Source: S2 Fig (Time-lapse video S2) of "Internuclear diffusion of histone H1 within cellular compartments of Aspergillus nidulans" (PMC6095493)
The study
The authors use fluorescently tagged linker histone H1 in living multinucleate hyphae to ask whether the protein stays in its own nucleus or can move between nuclei.

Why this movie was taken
Two strains with complementary nutritional markers were grown together in liquid medium so that their hyphae could fuse and form a heterokaryon. One strain makes native histone H1-GFP (green nuclei), the other native histone H1-RFP (red nuclei); both signals in one nucleus look yellow to orange. One panel: green and red overlaid on a grey transmitted-light image of the hyphae. 100X oil lens, 30°C, deconvolved maximum projections. Stated interval 15 min per frame, for about 15 h in the methods, though stills up to 780 min are cited; the file repeats frames (about 29 distinct of 85), so the time per file frame is unsure. No clock or scale bar is visible in the frames seen.

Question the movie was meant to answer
Does the H1 colour of individual nuclei change over time where the two strains meet, and if so, where and when?

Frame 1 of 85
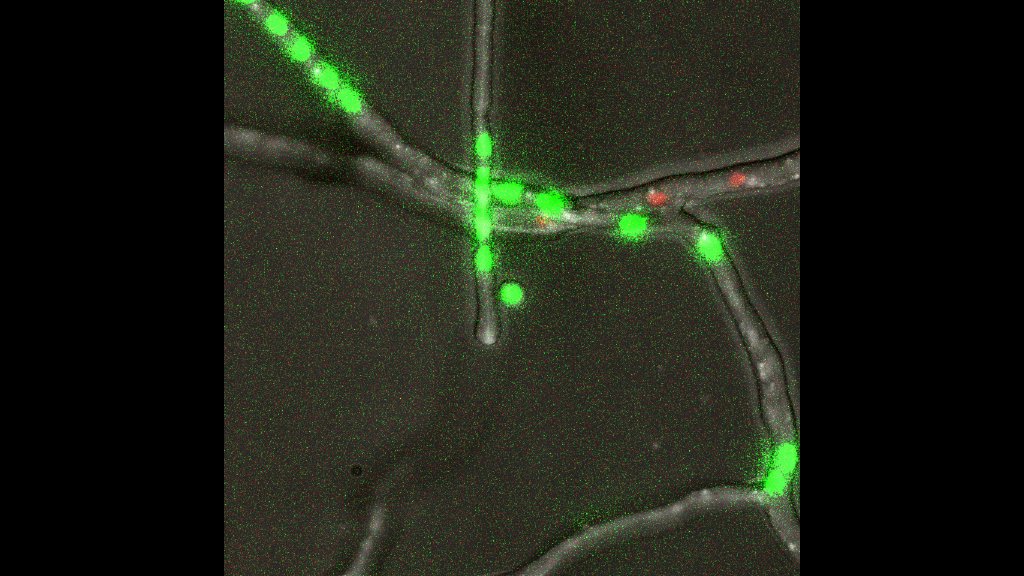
Aspergillus hyphae are tubes of shared cytoplasm holding many nuclei, divided by septa with pores. Linker histone H1 binds DNA where it enters and leaves the nucleosome, and in other eukaryotes it exchanges on and off chromatin within minutes. Here each strain tags its own H1, so a nucleus reports which H1 it holds. If hyphae fuse and mix their cytoplasm, a nucleus could gain its partner's H1 from existing protein released by other nuclei or from newly made protein imported from the common pool. A double-labelled nucleus alone would not separate these routes, or exclude nuclear fusion.

At the start the two H1 forms look largely separate. H1-GFP fills strings of nuclei in several hyphae, including a file of nuclei set back from the nucleus-free tip of the crossing hypha. H1-RFP marks two dimmer nuclei in the branch leading away from the junction, close to strongly H1-GFP nuclei. A faint RFP spot among the GFP nuclei at the crossing has a slightly mixed signal, but stray GFP light could explain that. The hyphae touch or overlap here, and a projection cannot show whether they have fused. The lone round GFP body beside the tip is probably an ungerminated spore.

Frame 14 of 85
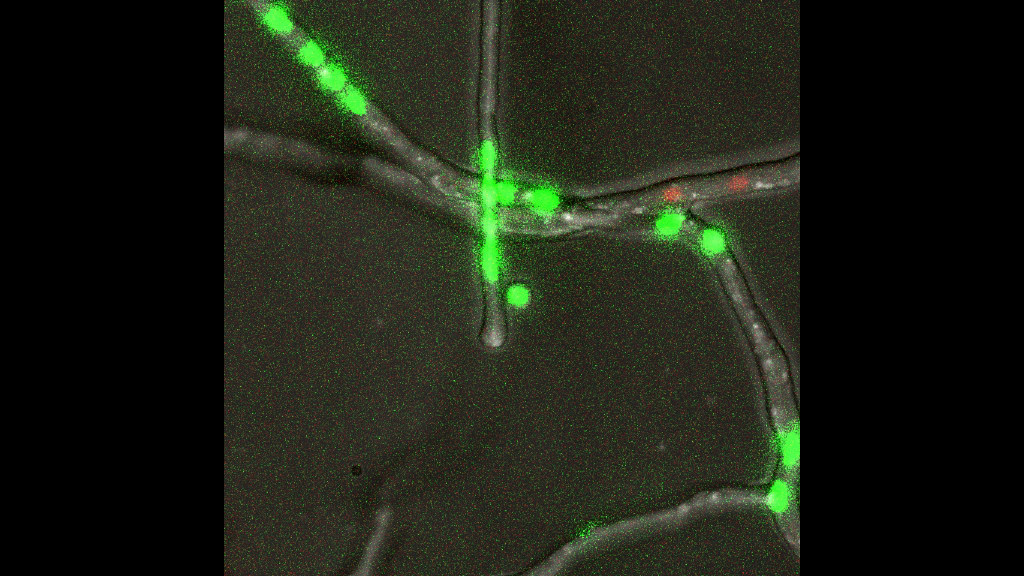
The two H1 forms remain separate: both nuclei in the branch still show only H1-RFP, although a strong H1-GFP nucleus has moved toward the branch point and now lies just beside the nearer one. GFP is bright enough that even modest uptake by an RFP nucleus should show, whereas a little RFP inside the saturated GFP nuclei could be missed. Either these hyphae do not yet share cytoplasm, or too little H1-GFP has been released or newly made to label the neighbour.

Nuclei shift along their tubes in different directions. The GFP pair at the crossing moves away from the branch, and a touching GFP pair farther along separates. This fits local movement by microtubule motors, probably dynein, better than one bulk flow. The crossing hypha's tip barely extends, so its growth appears paused. The faint mixed spot noted earlier soon vanished, so it does not support a stable double-labelled nucleus.

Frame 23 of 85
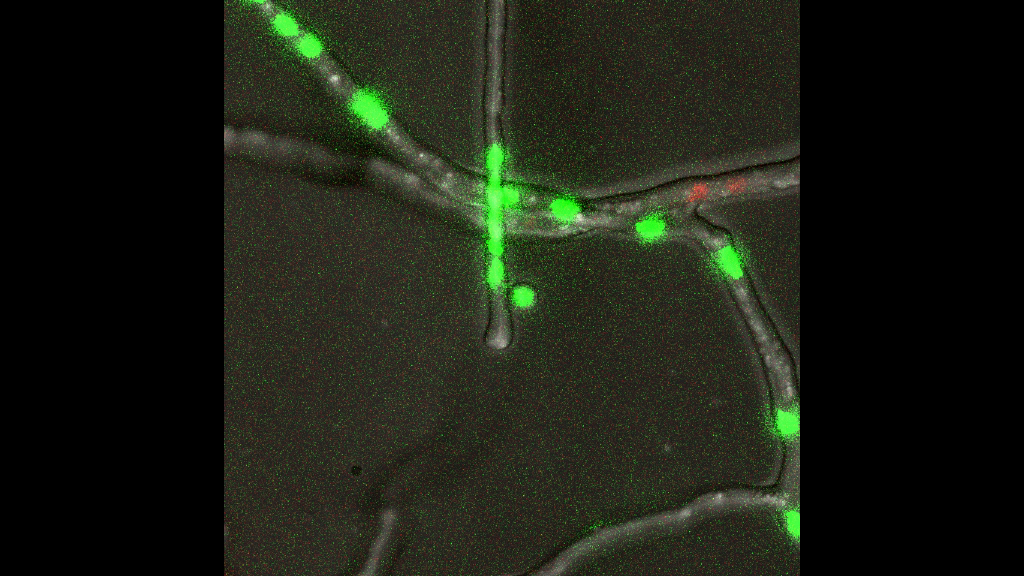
The two H1 forms still do not mix: both RFP nuclei carry only H1-RFP after their neighbour's close pass. The adjacent H1-GFP nucleus has travelled back toward the crossing along the lower side of the shared stretch, while the other GFP nucleus has moved farther down the side hypha. The two RFP nuclei have drawn closer together along the upper side. Those separate paths hint that the apparent branch point could be two hyphae lying side by side, with walls between the nuclei, though a projection cannot settle this.

Nuclei keep moving independently, as expected for motor-driven positioning. In the GFP-only hypha, the two nearest the crossing have come together into one larger body, more likely touching or overlapping than fused. In the crossing hypha, GFP nuclei advance slightly, but its tip barely grows. A very faint RFP spot just beyond that hypha is too weak to call a labelled nucleus.

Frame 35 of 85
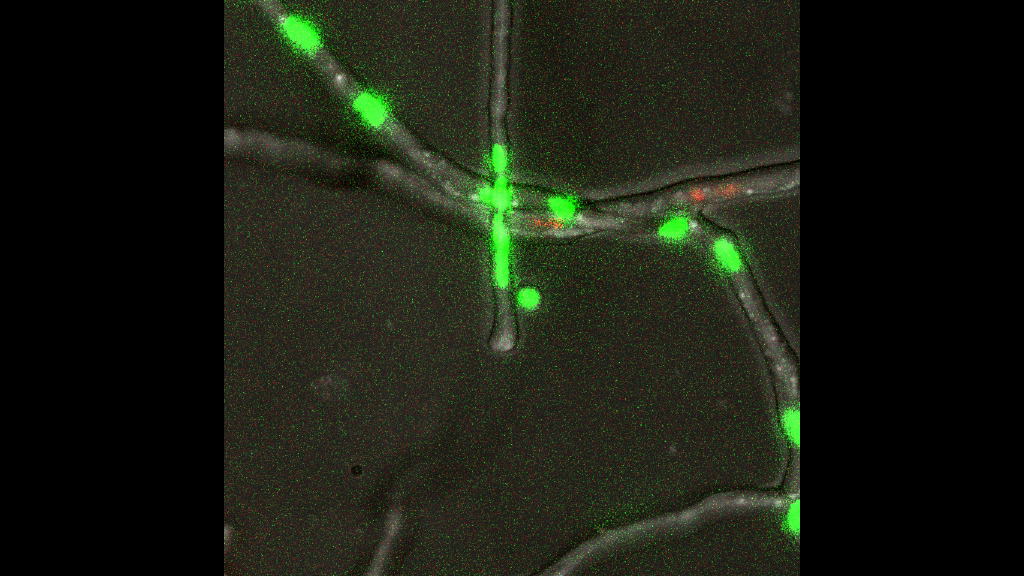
A weak H1-RFP signal becomes clearer in the lower tube beside the crossing, so RFP nuclei probably lie on both sides of the GFP nuclei. It recurs faintly here before brightening into a stretched or double body, so I was too cautious about the faint spot earlier: it is probably a real nucleus, or two close together. It may have moved into better view or gained newly made H1-RFP; fusion is not needed to explain it. Its orange tint is not convincing mixing, because a saturated H1-GFP nucleus lies almost against it, and the same spot carries no GFP when it first recurs.

The branch pair still holds essentially H1-RFP alone. The outer nucleus gains a trace of GFP above its surroundings in the last two images, although the inner one, nearer the GFP nuclei, does not. That could be the first trickle of H1-GFP, but it is too weak to call an exchange.

GFP nuclei keep shuttling locally: one returns toward the branch point, and another passes from one side of the crossing hypha to the other. In the GFP-only hypha, the large body becomes elongated and then compact, while the next pair merges in outline, probably by crowding. The crossing tip remains stalled.

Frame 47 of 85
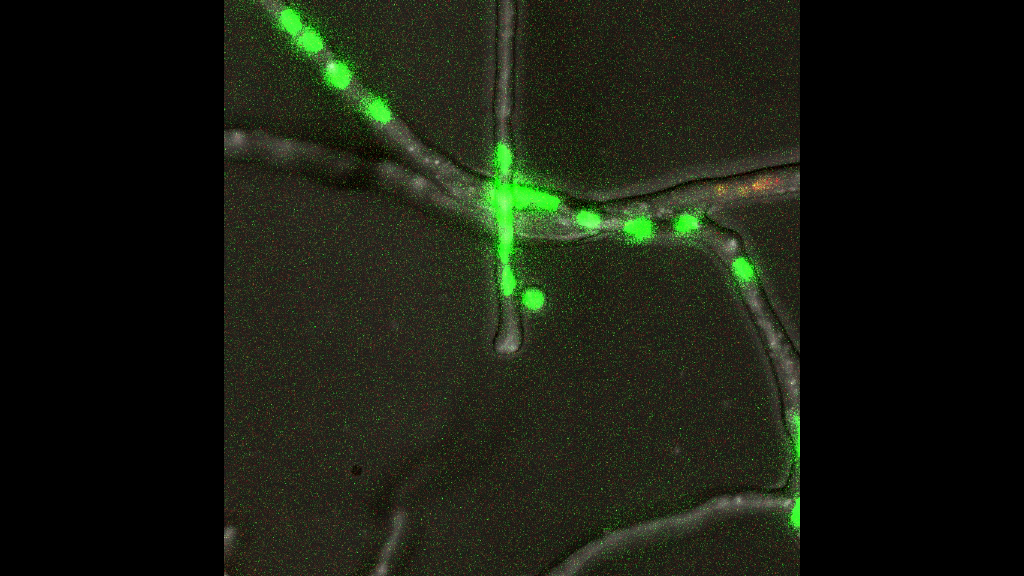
H1-GFP appears in the branch's H1-RFP nuclei in a single imaging step, between frames 35 and 38: the first convincing sign that H1 from the two strains has mixed. The RFP nuclei become long double-labelled streaks. H1-RFP signal in the branch jumps about fivefold, and H1-GFP signal along the shared stretch and side hypha more than doubles. The GFP-only hypha, the crossing hypha and the lone spore barely change, so this flare belongs to these tubes and is not a brighter exposure. Mitotic elongation, fast nuclear movement while the image stack was taken, or extra nuclei passing through could each contribute. The flare then fades, but mixed signal persists as the bodies move farther from the GFP nuclei, so stray light is an unlikely explanation. Their cytoplasm has therefore probably connected with the H1-GFP strain's, though the fusion site is not visible. This weakens my idea that walls keep them apart. GFP nuclei along the shared stretch show no clear matching gain of H1-RFP.

After the flare, GFP bodies on the shared stretch and side hypha are more numerous and most are about 60% of their earlier area, while the branch shows three bodies instead of two. The spore and the single nuclei of the GFP-only hypha keep their size, so division fits better than arrivals, though it is not seen directly. Nuclei within one *A. nidulans* cell normally divide together, with nuclear pores partly disassembled (PMC4492595), which offers a possible exchange window, although import of new H1-GFP would suffice. The GFP-only hypha's two large bodies resolve into four of ordinary single size, supporting earlier crowding. The lower RFP nucleus disappears from view.

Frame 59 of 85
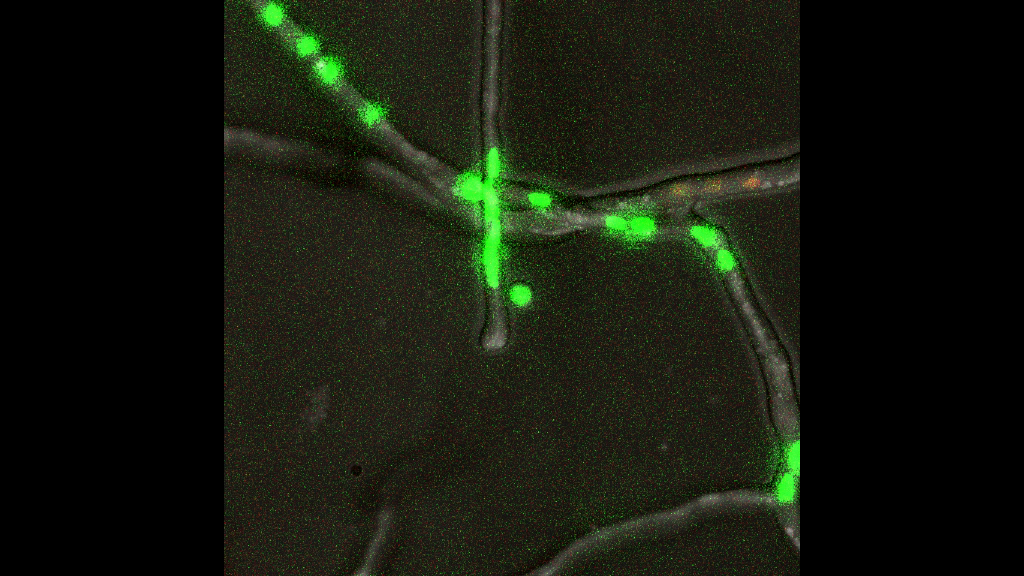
H1-GFP remains in the branch's H1-RFP nuclei, so the mixing is lasting. Three small double-labelled bodies line the branch. The one nearest the junction has the highest GFP share, and the outermost still looks mostly H1-RFP. Yet once the glow around each is discounted, all three carry similar H1-GFP; the outermost simply holds more H1-RFP and is slightly larger. The grading therefore does not show H1-GFP entering from the junction side. Division could explain it if the inner two are sisters that split one nucleus's H1-RFP, but that is a guess.

Briefly, one double-labelled nucleus slips past the branch point onto the upper side of the shared stretch, just above the GFP nuclei, and then draws back. The branch is thus probably continuous with that upper side. No strong GFP nucleus enters the branch in these images, which makes nuclear fusion less likely than transport of H1-GFP through shared cytoplasm. At that moment the lower tube's RFP nucleus reappears faintly without clear GFP, so mixing may not have reached it.

GFP nuclei keep shuttling: one on the shared stretch turns into the side hypha and meets a nucleus coming back. The cluster beside the crossing splits, leaving one nucleus there and a large body on the opposite side. In the GFP-only hypha, four bodies become three and then four again, supporting crowding over division. The crossing tip stays stalled.

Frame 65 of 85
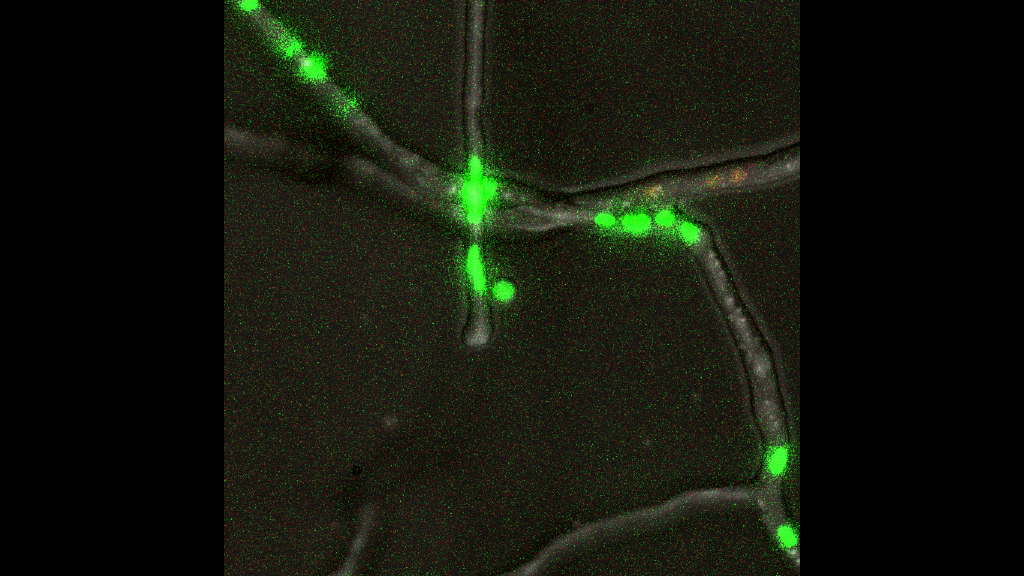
The mixed state persists: all three nuclei in the branch still carry both H1-GFP and H1-RFP. The innermost moves slightly toward the junction, while the middle one moves outward to join the outermost. Two H1-GFP nuclei return from the side hypha and line up beside the innermost body. It then looks greener, but the cytoplasm around it brightens as well and its signal above that glow does not rise, so stray GFP light exaggerates its share and this close pass brings no abrupt transfer. H1-GFP probably entered through shared cytoplasm and stays bound to chromatin there. The GFP nuclei show no clear H1-RFP gain: their RFP signal, which is not saturated, stays close to that of GFP nuclei in the separate hypha and the spore. A small gain could still be missed, because the H1-RFP supply is dim.

Neighbouring nuclei still move in different directions, as motor-driven positioning predicts: those two go back toward the junction, while farther down the side hypha one nucleus leaves its partner and passes the next branch point. At the crossing, the GFP nuclei on both sides gather into one crowded mass, and a gap opens in the crossing hypha's file. Overlap explains this better than fusion.

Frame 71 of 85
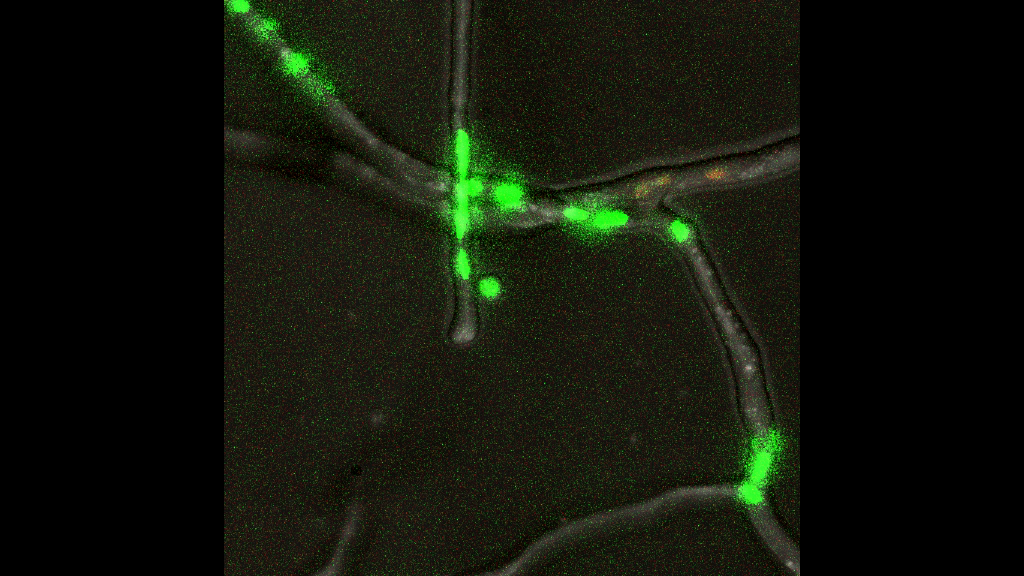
The mixed state lasts while the three double-labelled nuclei rearrange. The middle one leaves the outermost and moves back to sit against the innermost; the outermost first shifts toward the junction, then settles alone. The outermost is still the richest in H1-RFP, although its GFP-to-RFP ratio creeps up from about 0.4 to 0.5 in display units; that step is close to the noise. The inner two stay near 0.8. H1 therefore seems to equalise slowly between neighbours, and nuclear spacing makes no obvious difference.

At the crossing, the crowded GFP mass comes apart into a file along the crossing hypha and a large body moving up the shared stretch, supporting overlap over fusion. That body follows the upper side, roughly in line with the double-labelled branch, so it may mark a continuous route, but it has not entered. Another GFP nucleus dips into the side hypha and returns, while others gather at the next branch point, again suggesting local motor-driven shuttling. Their extra body could be a new arrival or a division product.

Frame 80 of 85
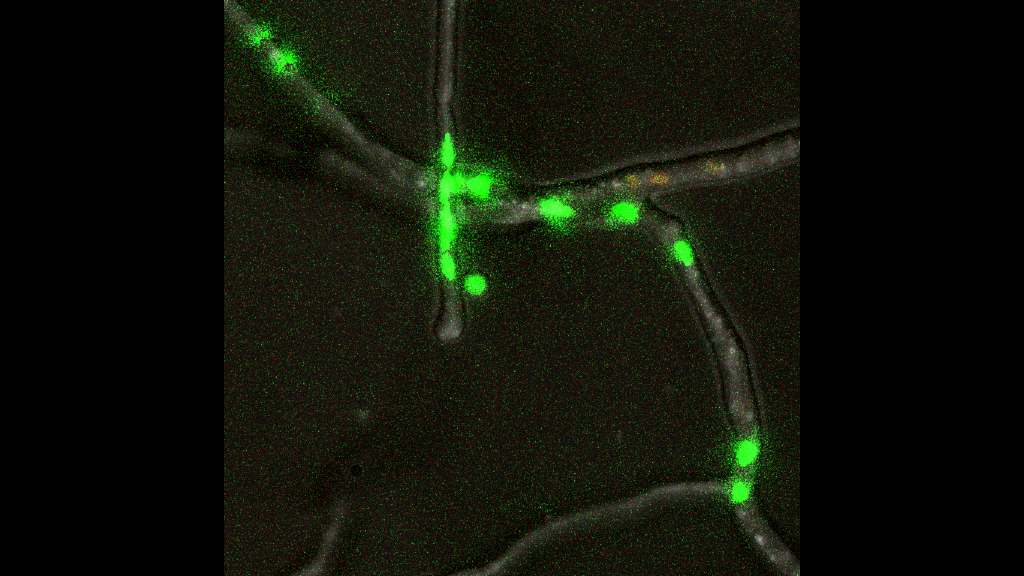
The mixed H1 state persists, but the order along the branch changes. All three nuclei still carry both H1-GFP and H1-RFP: the outermost moves in, the inner two briefly merge in outline, then all three spread out again. The largest, most H1-RFP-rich body was outermost before this crowding and lies in the middle after it, while the outermost is now small and evenly mixed. Nuclei probably changed order within the tube, although they cannot be followed individually through the contact. On that reading, the RFP-rich nucleus keeps gaining H1-GFP slowly, its GFP-to-RFP ratio rising from about 0.5 to 0.6.

The large GFP body that seemed to be heading along a route to the branch advances a little, then retreats to the crossing, so H1-GFP persists in the branch without a bright GFP nucleus being seen to enter. On the shared stretch, two GFP nuclei join in outline and separate in opposite directions, supporting contact rather than fusion. Another moves farther down the side hypha. The crossing tip remains stalled.

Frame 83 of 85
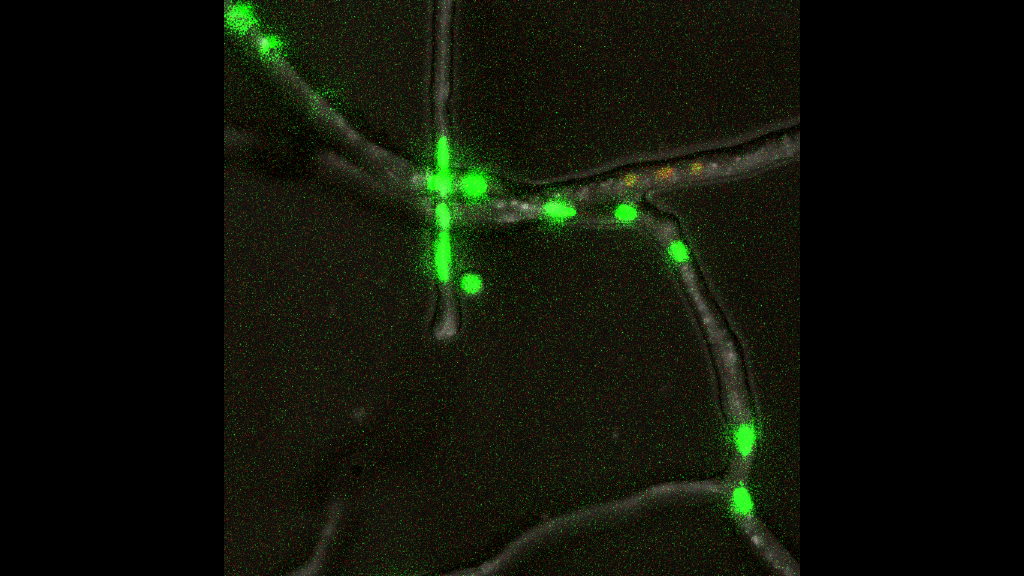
The double-labelled state holds to the last image of the movie: all three branch nuclei keep both H1-GFP and H1-RFP while their positions change. The middle one moves outward and the outermost moves in, so the three become almost evenly spaced. Dynein is needed to spread nuclei along *A. nidulans* hyphae (PMC6065395), and probably does so here. The middle nucleus again has the lowest GFP share, with a GFP-to-RFP ratio near 0.6 against 0.8 to 0.9 in its neighbours, which supports a change of order while they were close. Compared with the first images after mixing, every ratio is higher although the GFP spore has not brightened, so H1-GFP has probably kept accumulating slowly.

At the crossing, GFP signal that bridged to the large body disappears and a bulge appears on the opposite side, so a nucleus probably passed above or below the crossing hypha along a continuous tube. The two leading GFP nuclei in the crossing hypha join in outline, probably by crowding, as its tip stays stalled. The GFP-only pair moves away together, while the pair at the next branch point separates. No bright GFP nucleus enters the double-labelled branch.

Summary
*Aspergillus* hyphae are shared tubes in which many nuclei move and can draw on common cytoplasm, so tagged linker histone H1 shows which strain's protein each nucleus holds. File repeats leave timing uncertain, so the hours give both readings: 15 min per distinct image, or the file spanning about 15 h. From frame 1 to 35 (up to about 3 or 6 h), the two branch nuclei held essentially H1-RFP alone despite strong H1-GFP nuclei passing close by, with at most a trace of GFP in the outer one at the end. In the single step to frame 38 (about 3¼ or 6½ h) they also carried H1-GFP, probably taken up through newly shared cytoplasm. At that step both H1 signals flared in the branch, shared stretch and side hypha only. Afterwards GFP bodies there were smaller and more numerous, probably through mitosis. From frame 47 to 83 (about 4–7 or 8–15 h), three branch nuclei stayed double-labelled while they regrouped, and their GFP share rose slowly. Elsewhere, GFP nuclei shuttled in different directions, as motor-driven positioning predicts, and the crossing hypha's tip barely grew.

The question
Yes: the branch nuclei beyond the junction change from H1-RFP alone to carrying both H1 forms. The change falls between frames 35 and 38, one imaging step. Frames 1 and 23 show the state before, and frames 47, 59, 71 and 83 show it lasting. The onset is abrupt, but mixing then continues slowly: the GFP-to-RFP ratio of the most RFP-rich nucleus rises from about 0.4 to 0.6 in display units between frames 56 and 83, if it is correctly followed through a change of order. The exchange looks one-sided: GFP nuclei gain no clear H1-RFP, although a small gain could be missed. The movie answers when and where clearly within the frame order, but does not show the fusion site or fix the clock time. No bright GFP nucleus is seen entering the branch, so nuclear fusion is less likely, but the movie cannot separate H1 released by other nuclei from newly made H1-GFP.

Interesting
1. H1-GFP appears at the step when nuclei in the branch, shared stretch and side hypha flare and stretch, and most GFP bodies there are left at about 60% of their former area, while the spore and GFP-only nuclei keep their size. Nuclei within one *A. nidulans* cell normally divide together with partly open pores (PMC4492595), so one mitosis may have admitted H1 across a newly fused compartment. Confidence is low to moderate, because division is not seen directly and nuclei may also have streamed through. Test: image a mitotic marker with H1 every minute, or block mitosis with a temperature-sensitive *nimA* mutant.

2. The branch nuclei take up H1-GFP quickly, then gain only slowly, and stay far dimmer than GFP nuclei through frame 83. Cytoplasmic supply may be limited, or resident H1 may occupy most sites. The dimness is clear; the cause is a guess. Test: photoconvert H1 in one nucleus, with and without cycloheximide, and measure its spread at non-saturating exposure.

3. H1 mixes while bright GFP nuclei stay out of the branch, although they shuttle nearby and a double-labelled nucleus briefly enters the shared stretch. A lower RFP nucleus beside the crossing reappears at frame 53 without clear GFP, so sharing may be confined to particular tubes. A narrow fusion bridge or septal pore may pass protein more readily than nuclei. Confidence is low to moderate, because only a small field is visible and nuclei could cross between images. Test: label walls and septa, and follow free cytoplasmic GFP alongside nuclei.

